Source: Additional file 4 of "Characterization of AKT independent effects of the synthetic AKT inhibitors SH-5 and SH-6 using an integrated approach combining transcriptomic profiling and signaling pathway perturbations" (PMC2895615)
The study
The authors treat human colorectal cancer cell lines (SW480, HT29, HCT116) with SH-5 and SH-6, synthetic phosphatidyl inositol phosphate analogs designed to block the kinase AKT. They examine AKT phosphorylation, cell shape, growth, gene expression and cell division.

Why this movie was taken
It is one of three time-lapse recordings of SH-6 treated SW480 cells; a separate movie shows control cells given only the solvent DMSO. SH-6 was used at 10 µM. Recording began 24 h after the compound was added, and the paper's images cover the period 24 to 48 h after treatment. Single-panel bright-field images, cropped to a small field; no fluorescent marker, so colour carries no information. One picture was taken every 30 s and the movie was assembled at 25 pictures per second. The file has 703 frames; if each distinct frame is one picture, it spans roughly 3 h. The exact start time of this clip and the scale are not given.

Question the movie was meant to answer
How do SH-6 treated SW480 cells behave over time, in particular if they divide?

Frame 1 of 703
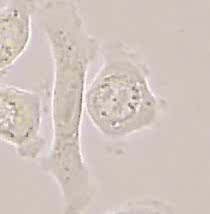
These are SW480 cells, a human colorectal cancer line, growing attached to the dish, with contrast coming only from cell thickness and refractive granules. Growth-factor receptors normally activate PI3-kinase, which makes PIP3 in the plasma membrane; AKT binds this lipid through its PH domain, is phosphorylated, and promotes survival, growth and cell-cycle entry. SH-6, a lipid analog, is meant to block that step. SW480 carries mutant KRAS and APC, so other growth signals may persist. The experiment asks whether cells exposed for at least a day still move, survive and divide.

At the start the cells are alive-looking, adherent and apparently in interphase. One cell is stretched into a long band, its thick middle probably holding the faint elongated nucleus, and it fans out into thin lamellae at both ends, which suggests adhesion and traction at opposite poles. Its neighbour is compact, with thin ruffled margins still on the substrate and refractile granules, probably lysosomes, endosomes or lipid droplets, ringing a clearer central region that is likely the nucleus. No cell shows full mitotic rounding, a chromosome plate or a cleavage furrow, nor the shrinkage and vigorous blebbing of apoptosis. SW480 is naturally mixed in shape, so this frame alone cannot attribute these forms to SH-6.

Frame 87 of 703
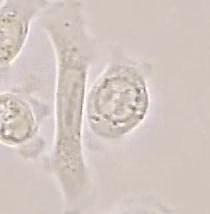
Over roughly 20 minutes, if each distinct frame is one picture, the compact cell gives up its spread shape and rounds. The pointed corner facing open dish is drawn in gradually, mostly in the later part of the interval, leaving a smooth edge with only faint lamella on the substrate. Such retraction probably means adhesions at that corner released while cortical actomyosin pulled the edge inward. Its granules now form a clearer ring around a central area with darker patches, supporting the earlier reading of that area as the nucleus; the patches could be nucleoli or condensing chromatin. Rounding might therefore precede mitosis, but ordinary loss of a protrusion would look similar, and no chromosome plate is visible.

The neighbour across the elongated cell also becomes rounder, yet keeps thin, shifting protrusions. The elongated cell stays stretched and anchored, its long nucleus now clearer with dark bodies that are probably nucleoli, consistent with interphase. None of the cells divides or shows the vigorous blebbing of apoptosis.

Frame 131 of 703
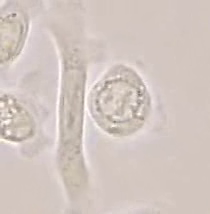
Over roughly 11 minutes, if each distinct frame is one picture, the compact cell remodels its edge rather than progressing clearly into mitosis. Its lower margin briefly draws out to a blunt point, then retracts to a smooth curve, while a faint thin lamella appears on the side facing open dish. This is probably local actin protrusion balanced by cortical contraction. The nuclear outline and its dark patches persist in nearly the same arrangement, favouring nucleoli in an intact interphase nucleus over condensing chromatin and weakening the earlier mitosis idea.

Organelle traffic also continues: a granule beside this nucleus shifts outward to the lower cortex, and in the elongated cell a dark granule travels from the upper lamella toward the perinuclear cluster, probably by dynein-driven transport on microtubules. That cell narrows slightly but stays anchored, and the left-hand neighbour keeps making short-lived protrusions. SH-6-treated cells therefore remain active, without division or overt apoptosis here.

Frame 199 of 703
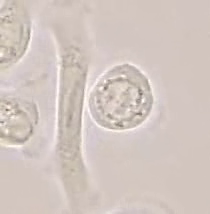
The compact cell tightens into a nearly round body over roughly 17 minutes, if each distinct frame is one picture. It first becomes a narrow oval as its margin facing open dish draws in. Its lower end then pulls up fairly quickly, while the open-dish side bulges out again. This order suggests cortical actomyosin contraction shifting around the periphery as adhesions weaken, rather than steady migration.

Its granules still ring the nucleus, so the nuclear region has not been invaded or broken down. The long central dark patch is now less continuous, more like separate spots. This could be early chromatin condensation or nucleoli changing focus as the cell thickens, so prophase stays possible but unproven.

The elongated cell remains anchored, its slender nucleus unchanged. The lower left-hand neighbour extends a thin, crescent-shaped protrusion beyond its dense body, and the upper one spreads slightly farther into view. Shape control and motility therefore persist under SH-6, with no metaphase plate, furrow or apoptotic fragmentation.

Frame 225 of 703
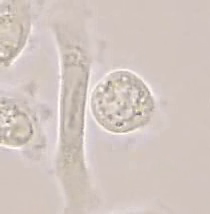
The compact cell finishes rounding in about 6 to 7 minutes, if each distinct frame is one picture, and its nuclear region now becomes harder to distinguish. The blunt peak at its top draws in first, leaving an almost circular outline, as expected if cortical actomyosin tension is evening out around a weakly attached cell. Small dark spots then appear inside the granule ring, whose inner border grows patchy, while several peripheral granules keep their places.

This could be nuclear envelope breakdown with chromosomes condensing, which makes mitotic entry more plausible than before. Granules coming to lie above the nucleus as the cell thickens would look much the same, and no metaphase plate is visible. Late in the interval, the open-dish side bulges slightly, so the cortex is not fully quiet.

The elongated cell keeps its interphase nucleus and dark nucleoli. The lower left-hand neighbour loses its crescent-shaped protrusion but keeps ruffling thin membrane, so protrusive activity continues under SH-6.

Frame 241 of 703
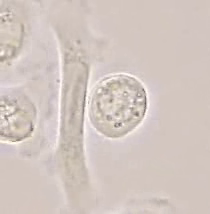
The compact cell stays rounded, but its cortex is still shifting. Over roughly 4 minutes, if each distinct frame is one picture, the bulge facing open dish draws in to leave an almost circular cell, then that side flattens while the lower end pushes out slightly. The granules, including the dark pair near the lower edge, largely keep their arrangement, so the new bulge fills with granule-free cytoplasm. This suggests that local actomyosin contraction is pushing cytosol toward a softer part of the cortex, rather than the cell migrating. The bulge is smooth and modest, unlike vigorous apoptotic blebbing.

The nuclear border remains indistinct and no metaphase plate or furrow appears, so mitotic entry is possible but unproven.

Around it, the upper left-hand neighbour pulls its dense body back, leaving thin membrane behind, and the elongated cell fans out a faint lamella near its upper granules. The cell at the bottom of the field ruffles into view again; its margin has come and gone since the first frame, so this is one pulse of repeated protrusion and retraction rather than a new arrival. Membrane protrusion therefore continues under SH-6.

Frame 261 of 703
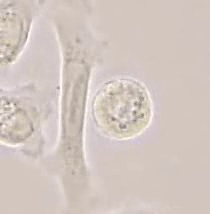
The compact cell becomes almost spherical and loosens from its surroundings, probably because even cortical actomyosin tension is overcoming weak remaining adhesion. Over roughly 5 minutes, if each distinct frame is one picture, its lower bulge first comes to a blunt point, then draws back. Late in the interval the whole cell shifts quickly away from the elongated cell, opening a clear gap between them. Its edge and granules also change contrast together, so it may be lifting or rolling slightly, which limits what can be read inside it.

The paired granule near the lower edge persists, and other granules gather in an arc toward open dish around a blurred, patchy centre. Strong rounding fits mitotic entry, but simple detachment fits too, as no metaphase plate is visible; the smooth surface argues against apoptotic blebbing.

The upper left-hand neighbour advances its dense body again, reversing its earlier retraction, while the elongated cell stays anchored with its interphase nucleus visible.

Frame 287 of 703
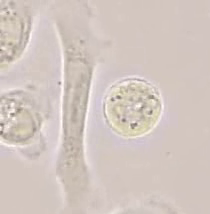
The compact cell now holds a stable sphere while its interior reorganises, as expected if cortical tension is even and the cell is barely anchored. Over roughly 6 to 7 minutes, if each distinct frame is one picture, it keeps its size and smooth outline and eases farther from the elongated cell, more slowly than in its earlier jump. The arc of granules on the open-dish side loosens, and dark granules appear on the opposite side, leaving them spaced around a patchy centre, while the lower cluster keeps its place. A spindle excluding organelles from the centre could produce this, so early mitosis remains plausible. Slight rolling or a focus change could too, and no metaphase plate is visible. Constant size and no blebs argue against apoptosis.

The elongated cell stays anchored with its interphase nucleus, but its lower end pushes out a small shoulder, probably local actin protrusion. The cell at the bottom also advances its ruffled margin, so motility persists under SH-6.

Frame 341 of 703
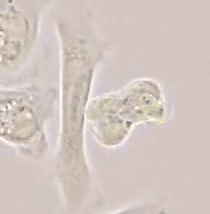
The rounded cell very probably enters anaphase and begins cytokinesis, which makes its earlier rounding best explained as mitotic. Over roughly 13 to 14 minutes, if each distinct frame is one picture, it stays spherical for most of the interval, then stretches slightly into an oval. Within the last couple of minutes it lengthens along nearly that same axis and pinches from both sides into two lobes. RhoA-driven actomyosin at the equator normally makes such a furrow; here the waist is still broad, and the dark granule cluster once near the lower edge now sits beside it.

Smooth bulges swell from both ends, one reaching the elongated cell. In other dividing cells, polar blebs relieve pressure differences that could destabilise the furrow (PMC8065111). The paper's control SW480 cells also bleb while they furrow, with more numerous and smaller blebs, so blebbing at this stage is not special to SH-6; the few broad bulges here could reflect a softer cortex, but that is a guess. Apoptosis is less likely given the paired indentations, although separating chromosomes cannot be resolved. SH-6 has therefore not blocked furrow initiation here; completion remains unseen. The elongated cell stays in interphase.

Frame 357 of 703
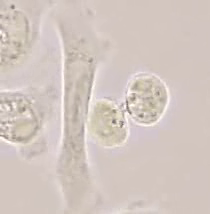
The mitotic cell drives its furrow down to a narrow bridge between two halves of similar size, which settles the earlier doubt: its rounding was mitotic. In roughly 4 minutes, if each distinct frame is one picture, the broad waist narrows quickly within the first minute or two, then tightens into a short, thin connection, as expected of a constricting actomyosin ring. The dark material left between the halves probably includes an intercellular bridge. I call them daughters for convenience, but until abscission cuts that bridge, which in other cells often takes an hour or more, they may still share cytoplasm.

The outer daughter first bears a large, clear polar bulge; a bulge then appears on its lower side, and both are absorbed as it rounds. That reversibility fits pressure release and cortical recovery, not apoptosis. The inner daughter retains the dark granule cluster near the cleavage site and stays against the elongated cell. Chromosome segregation remains unresolved, but SH-6 has not prevented furrow ingression here. Meanwhile, the bottom cell pulls its ruffled margin out of view for a minute or two, then starts a small new ruffle.

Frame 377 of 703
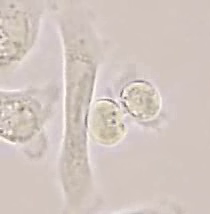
The daughters begin leaving mitosis: the outer one appears to start re-spreading on the dish. Over roughly 5 minutes, if each distinct frame is one picture, it first pushes out a small bulge on the side away from its sister and absorbs it within a minute or so, again fitting passing cortical weakness. Only late in the interval does a thin, ragged lamella emerge at its lower side, followed by a fainter one above. As CDK1 activity falls, cells usually relax their mitotic cortex and rebuild Rac-driven actin protrusions and integrin adhesions, so SH-6 has probably not blocked this recovery here. The cell body looks smaller, perhaps because cytoplasm enters the lamella or its height changes.

The inner daughter rounds against the elongated cell, its granules still near the cleavage site, without a clear lamella. Fine material still links the sisters, so abscission remains unproven. The bottom cell ruffles strongly for a couple of minutes in mid-interval, then lets most of that margin go, another short protrusion cycle.

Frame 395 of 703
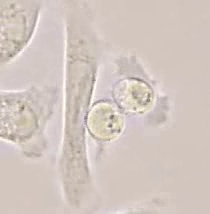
Both daughters now rebuild attachment to the dish, which strengthens the case that mitotic exit is proceeding under SH-6. Over roughly 4 to 5 minutes, if each distinct frame is one picture, the outer daughter's first lower lamella shrinks to a thin spike while the upper one quickly widens into a ragged sheet. A second sheet then spreads on the side away from its sister, late in the interval. Probably Rac- and Arp2/3-driven actin is testing several directions before adhesions stabilise, since no axis has been chosen. The inner daughter, now rounder, sends out a small lower lamella that partly withdraws, so it lags behind.

The outer daughter's dark granules gather on its far side, and a clear, rounded bulge swells toward its sister, probably cytosol pushing past a locally weak cortex. The bulge closes the gap between the daughters and hides any bridge, so abscission remains unknown. Neither daughter fragments. The elongated cell narrows near its upper end but stays anchored.

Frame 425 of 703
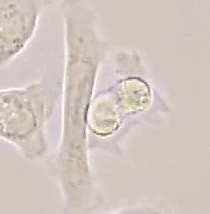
The inner daughter now catches up in re-spreading, so both sisters are rebuilding adhesion. Over roughly 7 to 8 minutes, if each distinct frame is one picture, its small lower foot widens into a ragged sheet that extends along its open-dish side, probably through branched actin growth and new integrin contacts. Its body becomes oval, and around mid-interval its upper part clears while dense material gathers below. This could be cytoplasm redistributing as the cortex softens, or the cell tilting, since its dark granules also blur from view; a re-formed nucleus cannot be identified.

The outer daughter absorbs most of its bulge toward its sister, supporting passing cortical weakness. Its far-side sheet shrinks to a small pointed flap while the upper one persists, so its protrusions are still competing.

The sisters now press together with a blurred boundary. Contact or overlap is likely, but abscission and, less probably, partial furrow regression remain unresolved. The bottom cell briefly ruffles, then withdraws that margin.

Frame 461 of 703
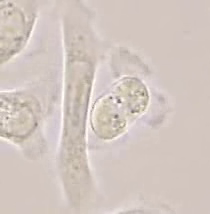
The sisters are flattening back into an interphase-like shape, but their separateness is now in doubt. Over roughly 9 minutes, if each distinct frame is one picture, both bodies broaden and their refractile rims thin, as expected when cortical tension falls and adhesion recovers. The zone between them first shows as a pale, narrow neck crossed by fine dark material, then widens. Late in the interval dark granules lie within it, and the lower notch smooths into an almost continuous outline.

No membrane boundary can be traced across this zone. Furrow regression, reopening cytoplasmic continuity before abscission, is therefore more plausible than my last note allowed, although two sisters flattening over one another could look similar; how far the notches fill in will help decide.

The outer daughter withdraws most of its upper sheet, then re-extends it as a broad fan, while its far-side flap enlarges and persists. The inner daughter's lower sheet spreads briefly, then fades. Actin-driven spreading thus continues under SH-6, still without a settled axis.

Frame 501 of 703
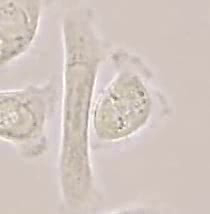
Cytokinesis now very probably fails: the two sisters merge back into one cell body. Over roughly 10 minutes, if each distinct frame is one picture, the notch facing open dish straightens within the first few minutes and bulges outward, while the notch beside the elongated cell fills more slowly to a shallow dent. In other cells, furrow regression is attributed to an unstable bridge, perhaps through lost anchoring of the plasma membrane to the cortex (PMC8699595). Here a deeply ingressed furrow apparently did not hold, and re-spreading probably pulled the cleft open within about half an hour of the thin-bridge stage.

Granules from both former halves keep separate clusters around the old waist, with no visible boundary between them, so the cytoplasm is probably shared but not yet mixed. A binucleate cell would be expected, although no nuclei are resolved and tightly overlapping sisters are not fully excluded. Whether SH-6 causes this cannot be judged from one cell.

The far-side flap shrinks, then returns as a thin arc, and the upper fan persists, so spreading continues despite the failed division.

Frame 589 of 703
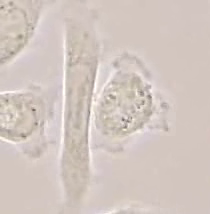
The failed division now looks settled: the cell stays a single body and flattens as one unit. Over roughly 22 minutes, if each distinct frame is one picture, the dent beside the elongated cell fills within about the first half and no cleft returns. The bright lower rim then fades, as expected when cortical tension relaxes and adhesion spreads.

The granule clusters of the two former halves hold their places at first. Late in the interval, a chain of granules links the far-side cluster to the lower one across the old division zone, supporting shared cytoplasm. Microtubule transport could place them there, although flattening might also bring hidden granules into focus. Smooth areas above and below this zone could hold two re-formed nuclei, but no envelopes can be traced.

The upper fan, far-side flap and a new lower sheet keep ruffling together, so actin protrusion persists under SH-6 without a chosen axis. The elongated cell's lower end tapers, probably through partial retraction.

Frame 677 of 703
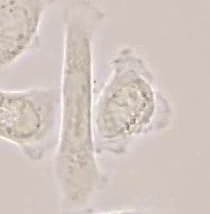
The failed division persists: the cell remains one body with no returning cleft through another roughly 22 minutes, if each distinct frame is one picture. Granules from the two former halves now form a nearly continuous arc along the far and lower sides, while the cluster nearest the elongated cell thins out. Late in the interval, two smoother areas lie inside this arc, separated by a fine dark line, the upper one holding a dark spot. These could be two re-formed nuclei with a nucleolus, as a binucleate cell would show, but a membrane fold could look similar and no full envelopes are traceable.

Its sheets repeatedly thicken into dark ruffles and redraw their edges within a few minutes. The far-side flap looks smooth only in the last pictures, too briefly to count as stable adhesion, so the upper fan, flap and lower sheet still compete.

The elongated cell reverses its lower taper from about mid-interval: that end widens and gains visible granules while its upper part narrows, probably as traction and cytoplasm shift downward. Around the same time the bottom cell spreads into a peak that reaches the elongated cell's foot, then retreats. The lower left-hand neighbour broadens its lamella toward the elongated cell. Motility and survival continue under SH-6.

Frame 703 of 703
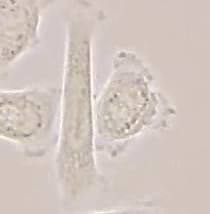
The cell that failed division ends the movie as a single, still-spreading body. Over roughly 6 to 7 minutes, if each distinct frame is one picture, no cleft returns and its granule arc holds along the far and lower sides. The fine line between the two smooth areas bends, then breaks into granular texture, so it cannot be trusted as a border between nuclei, and neither is a fold proven. A binucleate state remains expected but unproven.

Late in the interval, the bright rim below the upper fan dims as the body broadens into its base, probably as the cortex flattens and cytoplasm enters the lamella. The far-side flap draws into a ragged point with dark, thickened tips, suggesting ruffling with weak adhesion. The elongated cell stays anchored and in interphase.

In this clip, the SH-6-treated cell enters mitosis and furrows, but very probably does not complete cytokinesis. The paper's other SH-6 movies each show a similar re-merging after a deep furrow, whereas two dividing cells in its control movie leave pairs that keep a visible boundary. That makes an SH-6 effect more plausible, but these are chosen examples and give no failure rate.

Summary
Division requires a cell to loosen its adhesions, round up under cortical actomyosin tension, separate its chromosomes, constrict an equatorial ring and keep the resulting bridge stable until abscission. Times assume one picture per distinct frame. Over about the first 65 minutes, one SH-6-treated cell withdraws its protrusions and becomes almost spherical, then holds that form. Mitosis is inferred in retrospect, because chromosomes are never resolved. At about 83 to 85 minutes it elongates and furrows, and by about 87 to 89 minutes only a thin connection joins two similar halves, about as fast as in the control movie (4 to 5 minutes from first elongation). Smooth polar bulges appear and are absorbed. Both halves then re-spread with ruffling lamellae, as expected at mitotic exit. From about 106 minutes their boundary blurs, and by about 125 minutes the cleft has largely opened into one body, which flattens without re-dividing until the end, about 176 minutes. The elongated neighbour stays anchored in interphase, and other neighbours keep ruffling in short cycles. No cell shows overt apoptosis.

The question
SH-6-treated cells stay attached, motile and alive-looking, and one attempts division: it rounds (frames 225 to 287), furrows (341) and constricts to a thin connection (357). Division very probably fails, as the halves lose their boundary (425 to 461), merge (501) and remain one body (589 to 703). SH-6 therefore did not prevent mitotic entry or furrowing in this cell, but stable separation was not achieved. A binucleate product is expected but not shown here, and tightly overlapping sisters are not fully excluded. The paper's other movies support this reading: in the control, two dividing cells leave pairs that keep a visible boundary for roughly 3.5 to 4 hours, if its pictures are also 30 s apart, while in each of the other two SH-6 movies a deeply cleaved pair re-merges. A late cytokinesis defect linked to SH-6 is thus plausible, but a few selected cells give no failure rate, and cancer lines can also fail spontaneously.

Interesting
1. The furrow closes almost fully, yet reopens roughly 20 to 35 minutes later, during re-spreading. In the other two SH-6 movies the halves stay apart longer, roughly 85 to 95 minutes on the same timing, before merging. This suggests that an uncut bridge fails at variable times, so faulty bridge or midbody anchoring is more likely than faulty ring contraction. Confidence is moderate. Imaging a membrane marker, H2B, anillin and MKLP1 would test it, and photobleaching or photoactivating a soluble protein would show whether the halves share cytoplasm.

2. A few broad, reversible bulges form at the poles and later toward the sister. Control cells also bleb during furrowing, with many small blebs, and their daughters stay apart, so blebbing alone does not predict failure. The difference in bleb form could reflect a softer cortex under SH-6, but that is a guess. Bleb size and division outcome could be compared in many DMSO and SH-6 cells with myosin II and ezrin reporters.

3. No two nuclei can be traced in the merged cell here, but in one of the other SH-6 movies the merged body holds two rounded, granule-ringed areas side by side, very probably two nuclei. Confidence that the present cell is also binucleate is moderate. H2B or DNA staining at the end of such movies, and following the cells into the next mitosis, would show whether SH-6 generates tetraploid cells that can still divide.

